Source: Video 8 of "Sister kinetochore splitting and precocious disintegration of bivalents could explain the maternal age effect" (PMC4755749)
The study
The authors examine how chromosomes and their kinetochores are organised, and how they interact with the spindle, in fixed and live human oocytes from women of different ages. The oocytes were immature, unfertilised and donated by women in assisted reproduction treatment. In live oocytes they also follow chromosome alignment and segregation.

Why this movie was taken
It is one of the live examples used to study control of meiotic progression. One oocyte is shown in a single panel. Microtubules are green (the methods list EGFP-MAP4) and chromosomes magenta (H2B-mRFP1), both expressed from injected mRNA. Imaging was confocal at 37°C, typically with 4 µm sections covering 70 µm; how this movie was projected is not stated. The printed clock runs from 00:00 to 04:20 hrs over 27 frames, so about 10 min apart; what time zero corresponds to is not stated. Printed scale bar 5 µm. White and yellow arrows may mark particular chromosomes. Donor age is not given.

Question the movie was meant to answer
How do the chromosomes and spindle behave over this part of meiosis I, and is there a relation between chromosome position and whether or when the oocyte enters anaphase?

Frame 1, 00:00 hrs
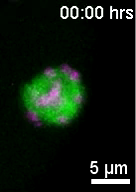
The spindle of this human oocyte looks like late-assembling or unsettled prometaphase I: EGFP-MAP4 marks a rounded microtubule mass about 8 µm across, without two clear poles. H2B-mRFP1 shows part of the chromosome set gathered in an irregular central mass, while at least five or six chromosomes or small groups sit around the spindle's edge. These have probably not congressed, or have slipped from the equator, although a tilted or end-on view in a projection could also make the spindle look round and an equatorial ring of chromosomes look peripheral.

In meiosis I, 23 bivalents, homologous pairs held by crossovers and cohesin, should attach with homologues facing opposite poles. Human oocytes do this without typical centrosomes, and other work shows that their spindles assemble over many hours and are often unstable. Balanced pulling and chromosome-arm forces bring bivalents to the equator. The anaphase-promoting complex then triggers separase to cut arm cohesin, and homologues part.

The spindle assembly checkpoint should delay this step while kinetochores lack attachment, but in mouse oocytes a few misaligned chromosomes do not reliably block it. The movie can test whether these outlying chromosomes reach the equator before anaphase, hold it back or are left behind. No homologue separation is visible yet.

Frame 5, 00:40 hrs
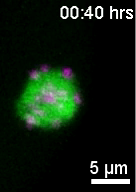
The oocyte is still in a prometaphase-like state, with its chromosomes being rearranged rather than settling onto a plate. The central H2B-mRFP1 mass changes form between successive 10-minute time points: it branches toward the spindle edge, curves, becomes a bent bar, and by 00:40 has loosened into several patches. Several chromosomes or small groups stay on the spindle surface throughout, so there is no net congression.

The MAP4-labelled spindle keeps its size but becomes more angular, still without two convincing poles. With no stable axis, kinetochores probably gain and lose attachments, and forces along the arms have no fixed equator to push toward. The continual reshaping makes a steady end-on metaphase plate less likely, but a rolling spindle, or chromosomes shifting in depth, could contribute to both the shape changes and the apparent dispersal.

The scattered patches do not form two opposing sets, so this is not anaphase. Misalignment persists without homologue separation, which is compatible with checkpoint delay but does not demonstrate it.

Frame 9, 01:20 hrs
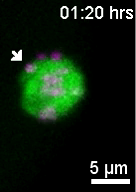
The oocyte is still in prometaphase I, but its chromosomes are partly regrouping. The patches that were loose at 00:40 had drawn into a compact central mass by 01:00, and despite further changes of form the mass is still there at 01:20. With a group at the lower edge and two chromosomes at the upper edge, it makes a rough band, flanked by stronger MAP4 signal. This may be an equator emerging between two broad, unfocused spindle sides, though a turn of the spindle could produce the same view.

The arrowed chromosome has not joined it. It has stayed on the spindle surface since at least 00:40, now more than 2 µm to one side of the band, while its two neighbours have moved closer together. It probably lacks a stable attachment to both sides, or sits where too few microtubules can capture it and push its arms inward. Homologues have not separated, so the anaphase decision is still open.

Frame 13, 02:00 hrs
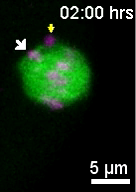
The oocyte is still in prometaphase I, but congression has become selective: some outlying chromosomes join a looser, longer band while others stay excluded. At 01:20 one chromosome still lay almost 3 µm from the central mass, on the spindle side opposite the white-arrowed one. It was drawn in by 01:40, probably after gaining attachments to both sides, and the group at the lower edge became continuous with the band. By 02:00 the band is a broken row of patches across the spindle. The MAP4-labelled spindle has grown to about 9.4 by 8.2 µm and is longest across this band, which supports a rough equator with two sides, though the poles remain unfocused.

The middle upper chromosome moved about 1 µm along the spindle surface to the white-arrowed one. They lie side by side from 01:40 and overlap by 02:00, so its earlier approach to the other neighbour did not last. That neighbour, now marked by the yellow arrow, sits almost wholly outside the MAP4 signal, probably without balanced attachments, though microtubules reaching it could be too faint to see. Lateral movement without congression suggests side-on, changing contacts, unless the spindle rolled slightly. Homologues have not separated.

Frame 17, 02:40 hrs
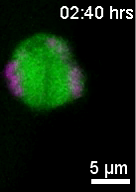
The oocyte has entered anaphase I with chromosomes still misaligned. At 02:10 the white- and yellow-arrowed chromosomes remained at the spindle edge, yet by 02:20 the central band was splitting across a MAP4-poor gap. The checkpoint was therefore probably satisfied or too weak to hold back APC activation and separase; attachment itself is not visible. In other human oocytes, too, misaligned chromosomes do not block anaphase I (PMC7925012).

The sets were about 5.4 µm apart by 02:30 and 7 µm by 02:40, with their main masses nearly 8 µm apart. The spindle stayed about 9.5 µm long, so movement toward its broad ends dominated; it instead widened from 8.5 to about 10 µm. The band was thus a true equator. The narrow dark midline is probably microtubule overlap where other proteins exclude MAP4.

The yellow-arrowed chromosome apparently entered the spindle's upper end by 02:20. At 02:30 patches of chromatin still arched around that end between the sets. By 02:40 most of this had joined one set as a trailing group, about a quarter of that set's H2B signal and so probably several chromosomes. Whether the yellow-arrowed one is among them cannot be told. The white-arrowed one lay near one pole at onset and can no longer be followed, so whether its homologues parted correctly is unknown.

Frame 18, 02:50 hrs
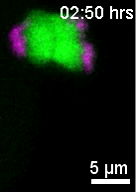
The oocyte is moving from chromosome-to-pole movement into late anaphase I, as its spindle becomes a compact microtubule array between the two sets. The sets are now about 8.5–9 µm apart, some 1.4 µm farther and only slightly slower than in the previous interval. Both main masses now cap the ends of the MAP4 signal, so pole-side microtubules have probably shortened away, leaving mostly interpolar bundles.

The spindle has narrowed from nearly 10 to about 7 µm and tilted. Its MAP4 signal is brighter over a smaller area while the total hardly changes, which suggests tighter bundling rather than new polymer. A notch at the dark midline may be early furrow pressure. No membrane is labelled, but faint cytoplasmic MAP4 marks the oocyte's extent: the spindle lay just inside its edge before anaphase, and now the half carrying the trailing group projects beyond it. This is probably the start of polar body extrusion. The whole spindle also shifted about 4 µm, part of which may be movement of the oocyte.

The trailing chromatin has moved poleward and partly caught up, supporting lagging rather than arrest at the midzone. It has not merged with the main mass, however: it remains a second group about 4 µm to one side, at the same spindle end. Reaching a pole does not show that its homologues segregated correctly.

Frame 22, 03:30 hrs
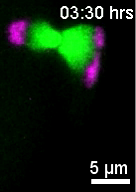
The oocyte is probably in cytokinesis, dividing off the first polar body. The MAP4-labelled array has been pinched at its midline from about 5.5 to 2.5 µm, about half of it in the first 10 minutes and then more slowly. Inward movement on both sides strengthens the earlier furrow idea. An actomyosin ring, directed by RhoA signalling from the midzone, would draw the interpolar bundles together; bundling by crosslinkers could add to the narrowing, and the membrane is still unlabelled.

The chromosome sets separate by about 2 µm more, to 10.5 µm, with almost no gain in the last 10 minutes, so segregation movement is nearly over. One set has drawn together and compacted. The other stays in two groups about 4 µm apart. The smaller, about a third of that set's H2B signal, is continuous in time with the chromatin that trailed at 02:40, so the set is split because late-arriving chromosomes reached a different part of a broad pole and never merged. Unfocused microtubule ends probably keep them apart.

The compact set lies against the oocyte's cytoplasmic haze. A second, separate haze has begun to appear beside the split set, beyond the oocyte's edge, so the split set is probably the one entering the polar body. No chromatin is resolved crossing the waist. Homologue distribution remains unknown.

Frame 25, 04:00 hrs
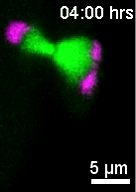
The oocyte has probably passed from segregation into telophase I, with the spindle remodelling unequally between the future daughters. The sets remain about 11 µm apart, while the waist narrows slowly, from about 2.5 to 1.9 µm, and keeps its dark midline. This fits slowing furrow ingression against a compacting midbody.

The half-spindle facing the compact set thins into a tapered bundle and loses about a sixth of its MAP4 signal, whereas the other stays broad and bright with no measurable loss. Microtubules are probably depolymerising faster on the compact set's side, though a tilt in depth could exaggerate this.

The faint MAP4 haze beside the split set has grown to nearly the level of the cytoplasm beyond the compact set, with a dark gap between the two. The split set is therefore probably in the growing polar body and the compact set in the oocyte, although no membrane is labelled. The half-spindle that is thinning is thus the oocyte's own.

The larger part of the split set has shortened and thickened, yet its two groups remain about 4 µm apart, joined by faint chromatin. No chromatin is resolved at the waist, but whether homologues segregated correctly remains unknown.

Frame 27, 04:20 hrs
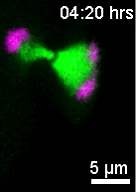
The oocyte is still in telophase I, probably turning the spindle midzone into a midbody as cytokinesis nears completion. The waist halves from about 1.9 to 0.9 µm, faster than in the preceding half hour, so constriction has not stalled. On the compact set's side, MAP4 signal falls by nearly a further third; it persists best beside the dark midline and fades toward the chromosomes, suggesting that microtubules disassemble from the pole side while midzone crosslinkers protect the overlapping bundles. The opposite half stays broad and bright, strengthening the earlier asymmetry.

The sets remain 10–11 µm apart, so segregation movement has ended. The split set's two groups stay joined by faint chromatin and, if anything, spread slightly. Cytoplasmic haze around this set, separated from the oocyte's by a dark gap, still supports its place in the polar body, but abscission and membrane closure cannot be judged.

Chromatin remains condensed, and no metaphase II spindle has formed. Overall, this oocyte entered anaphase within about 10 minutes of chromosomes being visibly misaligned, so full alignment was not required. Whether that produced aneuploidy remains unresolved.

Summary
In meiosis I, spindle microtubules should orient 23 bivalents so that homologues face opposite poles. APC-triggered separase activity then frees the homologues to part. This human oocyte spent 00:00–02:10 in prometaphase I: its MAP4-labelled spindle stayed rounded without focused poles but grew by about 30% in area, and its chromosomes repeatedly regrouped. A rough equatorial band emerged from about 01:20. One outlying chromosome joined it by 01:40, but others remained on the spindle surface, probably without stable attachments to both sides.

Anaphase began between 02:10 and 02:20. The sets reached about 7–8 µm apart by 02:40 with little spindle lengthening, so movement toward the broad spindle ends dominated. Chromatin trailing from one set then partly caught up but never merged with it, leaving that set in two groups. From 02:50 to 03:30 the microtubules between the sets were pinched at the midline, probably by a cytokinetic furrow. By 04:20 the sets were 10–11 µm apart and the waist under 1 µm, probably a forming midbody. Faint cytoplasmic MAP4 indicates that the split set entered the polar body and the compact set stayed in the oocyte. Membranes, attachments and final homologue distribution were not visible. Sizes rely on the printed bar, which makes this spindle about half as wide as the paper's other live example (Video 7), so proportions are safer than absolute lengths.

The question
The movie answers this partly. It shows clearly that complete alignment was not required for anaphase: two arrowed chromosomes were still at the spindle edge at 02:10, and the central band was splitting by 02:20. The 01:20 frame shows the earlier misalignment, and 02:40 shows segregation under way with chromatin trailing. Video 7 shows another oocyte entering anaphase with an arrowed chromosome near a pole, and other work reports that misaligned chromosomes do not block anaphase I in human oocytes (PMC7925012).

Whether misalignment delayed anaphase remains open. Persistent misalignment preceded onset for over two hours, but time zero is unknown, there is no aligned oocyte for comparison, and checkpoint and APC activity are unlabelled. A weak checkpoint, or one satisfied by attached but off-equator chromosomes, would both fit. One oocyte of unstated age cannot establish a general relation, or link misalignment to aneuploidy.

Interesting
1. The half-spindles disassembled unequally: from 02:50 to 04:20 the one on the oocyte side lost about 60% of its MAP4 signal, while the polar body half showed no measurable loss. In Video 7 the oocyte-side half also lost signal sooner. Cytoplasmic environment may set microtubule stability in each daughter. Fairly sure of the asymmetry, since two oocytes show it; its cause is a guess. Membrane labelling with volumetric MAP4 and EB3 imaging would test it.

2. The polar body set stayed in two groups, still joined by faint chromatin at 04:20. The smaller holds about a third of the set's H2B signal and traces back to the chromatin trailing at 02:40, so late arrival at a broad, unfocused pole probably kept it apart. Human oocytes can also divide in tripolar anaphases, segregating chromosomes into three groups (PMC7925012), but no third pole is resolved here. The split and its origin are clear, its cause a guess. Labelling pole proteins and kinetochores, then experimentally focusing the pole, would test it.

3. Congression was selective. One outlying chromosome was drawn into the band (01:20–01:40), while another slid about 1 µm along the spindle surface to the white-arrowed one (01:20–02:00) without congressing. Side-on microtubule contacts could carry chromosomes around the spindle without orienting them. Moderately sure of the movements, less of the mechanism, since the spindle may roll. Faster three-dimensional kinetochore tracking, cold-stable microtubule staining and CENP-E inhibition would help.

